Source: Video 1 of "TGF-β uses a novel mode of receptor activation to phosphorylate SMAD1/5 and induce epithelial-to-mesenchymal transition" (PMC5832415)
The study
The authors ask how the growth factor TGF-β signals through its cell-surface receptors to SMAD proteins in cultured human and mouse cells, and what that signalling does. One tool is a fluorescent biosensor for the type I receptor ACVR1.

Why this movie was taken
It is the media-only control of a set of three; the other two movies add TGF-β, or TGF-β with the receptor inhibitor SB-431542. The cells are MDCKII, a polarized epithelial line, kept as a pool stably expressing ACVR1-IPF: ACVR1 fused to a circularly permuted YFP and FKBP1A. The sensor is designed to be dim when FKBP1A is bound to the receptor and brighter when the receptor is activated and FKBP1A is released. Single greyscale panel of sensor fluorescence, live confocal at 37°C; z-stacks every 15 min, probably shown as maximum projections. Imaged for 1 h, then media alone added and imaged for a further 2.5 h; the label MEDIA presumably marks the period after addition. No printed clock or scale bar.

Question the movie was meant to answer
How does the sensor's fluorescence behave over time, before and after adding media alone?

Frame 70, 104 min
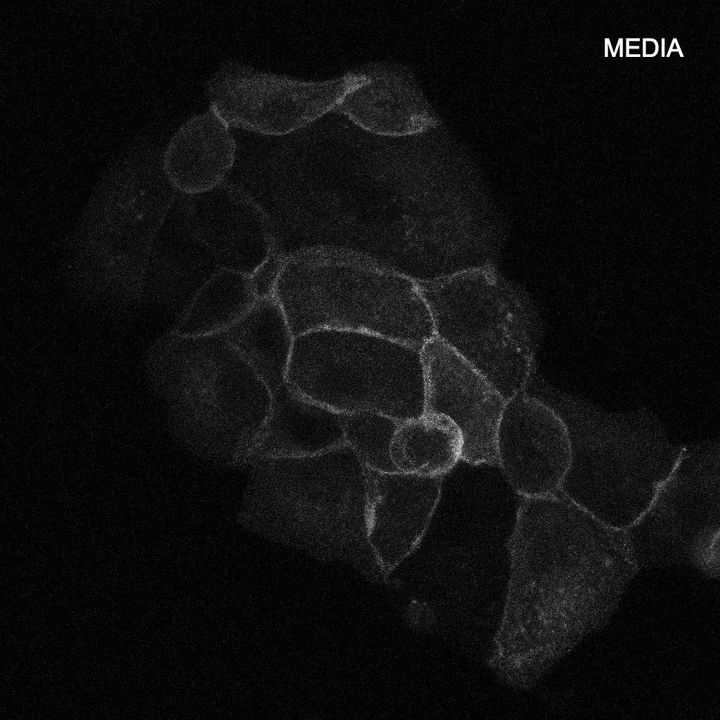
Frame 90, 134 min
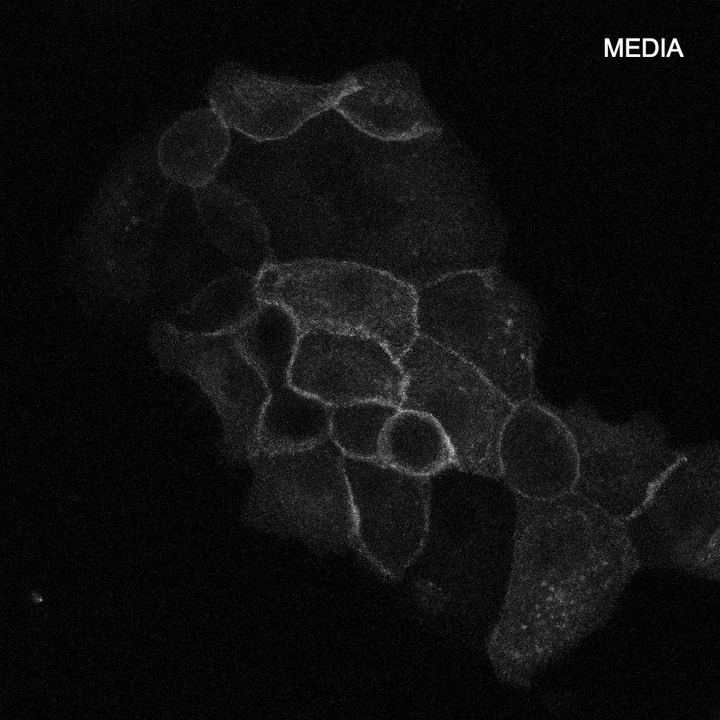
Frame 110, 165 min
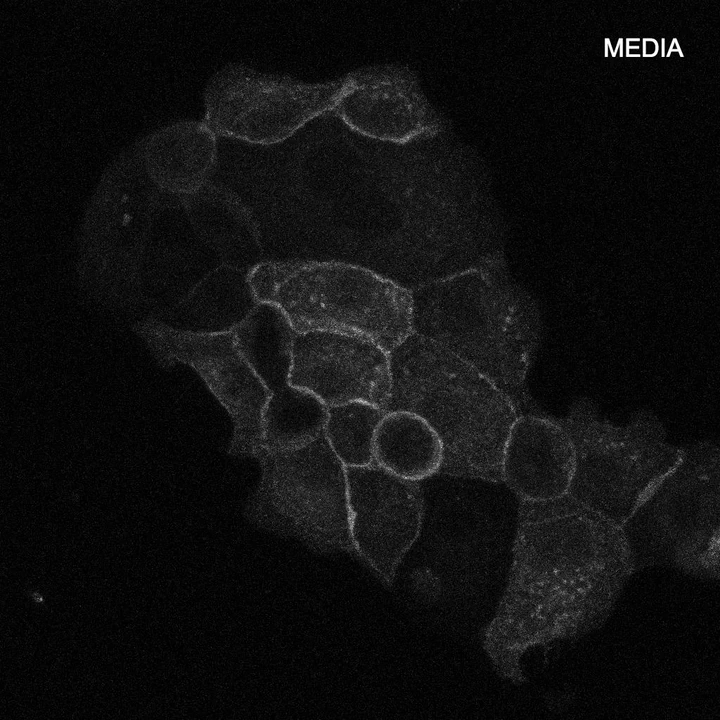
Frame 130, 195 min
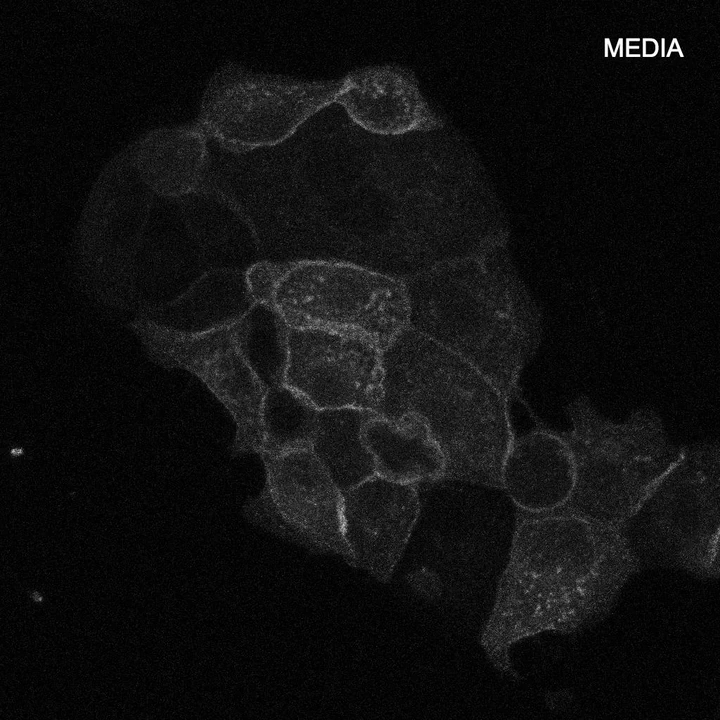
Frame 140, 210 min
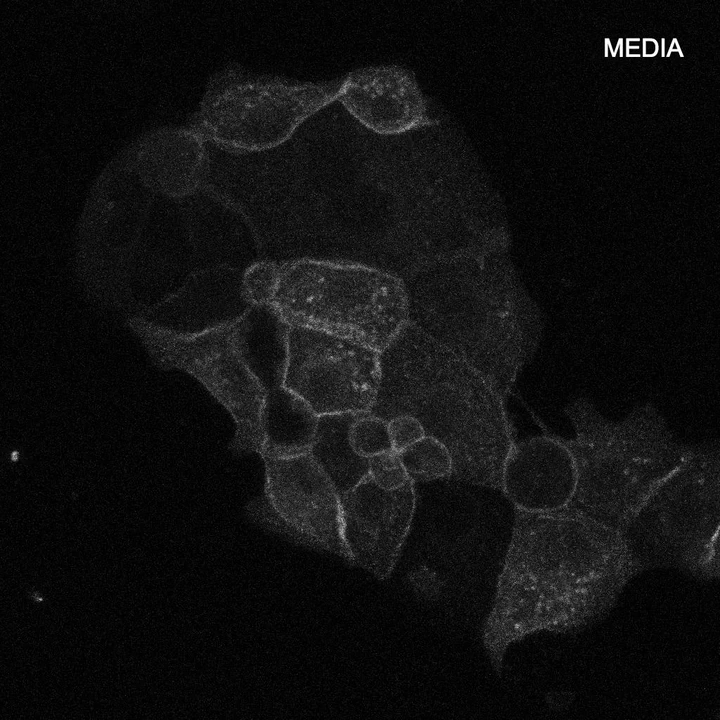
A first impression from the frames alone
A long-rounded cell partitions into four unequal membrane-bounded bodies within about 30 min. Seen: a smooth single ring at 180 min becomes an indented, lobed outline at 195 min. By 210 min it is four unequal bodies, each with its own sensor-lined contour, meeting at a common point. The cell was already compact at 0 min, so it stayed rounded for at least 3 h. Established: a normal epithelial division gives two daughters, usually within about an hour of rounding; multipolar spindles and long arrest can give three or more. Inference: a multipolar mitosis, possibly of a tetraploid or stressed cell, or apoptotic fragmentation after failed mitosis. The shared meeting point and clean rims favour cleavage, while the unequal sizes keep apoptosis open. Nothing in the background predicts it.

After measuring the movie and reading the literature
A rounded kidney cell splits into four bodies
In a control movie of MDCK kidney cells, one long-compact cell became four membrane-lined bodies instead of two, and one cell in a sister movie split into at least three, most likely an abnormal many-way cell division, although no DNA marker was imaged to prove it.

What cannot be settled comes first. No DNA, spindle or death marker was imaged, the z-stack is not available, and the movie stops at the first image that shows four bodies. Whether this was mitosis, whether the bodies are fully separate and whether they lived are all untested. I also looked for a normal one-to-two division in the MDCKII movies and found none to compare with.

What is seen is clear. The file holds 15 real images, one per 15 min. From 135 to 180 min the target is one smooth ring of steady area, about 3,340-3,425 px. At 195 min it is lobed; at 210 min it is four convex bodies of 770-1,453 px. New borders between them stand 1.61-1.80 times above the brighter side, while 300 random lines inside the earlier ring never exceed 1.22. Four bright spokes around a centre occur only at 210 min, for 13 of 121 trial centres against none earlier. The bodies hold very roughly 81% of the parent volume. The cell was compact from 0 min, but the clean ring dates only from about 135 min.

One cell in Video 3 is similar: round for at least 165 min, then lobed, with two clearly new borders. It supports at least three compartments. Four is not established, since a third border was already present and no centre gave four spokes. In all, 2 of 4 rounded cells followed split more than two ways; the other two, in the main movie, stayed round for about 105 min to the end.

The best explanation is multipolar cytokinesis after long rounding (about 70%, inferred). Apoptotic fragmentation remains possible (about 20%): unequal sizes and a rise in mean intensity from 40 to 47 favour it, while large smooth bodies and conserved size do not. The cause is untested. Imaging light lengthens RPE1 mitosis only to about 29 min in one study, so light alone is doubtful (PMC10620154); low serum, tetraploidy and sensor expression stay open.

The paper does not mention it in the passages read, and Fig. 4A's last still of this field is 180 min, just before the split. The nearest known case is a single SW1736 cancer cell that divided into four (PMC4773363). What is left as new is one such event, and one partial repeat, in an MDCKII sensor line: a new case of a known kind.

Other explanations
1. Apoptotic fragmentation or death in mitosis, about 20%. For: long compaction, unequal bodies, small marginal bumps at 180 min in Video 3, higher mean intensity in the bodies. Against: four large convex bodies, about 81% of estimated volume, smooth rims, little change in summed local signal. Needs a caspase or DNA marker; cannot be run.
2. Large blebs or reversible lobes of one cytoplasm, about 7%. For: projection, one image with four borders. Against: bright ridges cross the interior, 1.61-1.80 against a null maximum of 1.22. Needs the z-stack; not available.
3. Overlapping neighbours or two cells dividing together, about 2-3%. For: early overlap with the neighbour on the left; Video 3's cell lies over a neighbour. Against: single closed ring at 135-180 min, neighbours still identifiable after.
4. Splice, drift or display artefact, under 1%: neighbours are continuous across the change.

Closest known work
Nearest: PMC4773363 (opened), a chance live recording of one SW1736 thyroid cancer cell dividing into four viable daughters. Same: incidental one-to-four split. Differs: cancer line, H2B-GFP, followed for 35.5 h. Left as new: the same kind of event in an MDCKII sensor line, with membrane signal only and fate unknown.
PMC2289843 (opened in part): multipolar mitoses in SW480, WiT49 and HEK293, mostly tripolar or tetrapolar, with longer metaphase. Differs: DNA and spindle evidence, human lines.
PMC6721694 (opened in part): multipolar divisions after heat shock; cites 48% of tetraploid RPE-1 and 97% of binucleate HeLa dividing into three or more. Differs: heat, cancer lines.
PMC3208627 (opened in part): tetraploid cells with multipolar mitosis, p53 dependent. Differs: MEFs, 3T3, N/TERT1.
PMC10620154 (opened in part): strong light lengthens RPE1 mitosis to about 29 min against 20, without death or other severe abnormality; this counts against light alone explaining hours of rounding.
PMC4696517 (opened in part): MDCK mitotic rounding under confinement; no four-way division in the passages read.
Searches for MDCK multipolar or tetraploid division and for ACVR1/FKBP12 with multipolar division returned no direct match.

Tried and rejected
Splice or held-frame artefact: 15 held images, neighbours continuous. Saturation: maximum in the disc 215 of 255. Overlap: single closed ring before the split. Hand-placed centres as the source of the borders: random-line null and spoke count run. My earlier claim of four compartments in Video 3 was narrowed to at least three. Circle fits for the two other rounded cells were poor, so those rest on images. Watershed at 195 min dropped. A dim paired blob in Video 2 already looks like two bodies at 75 min, so it is no division control.

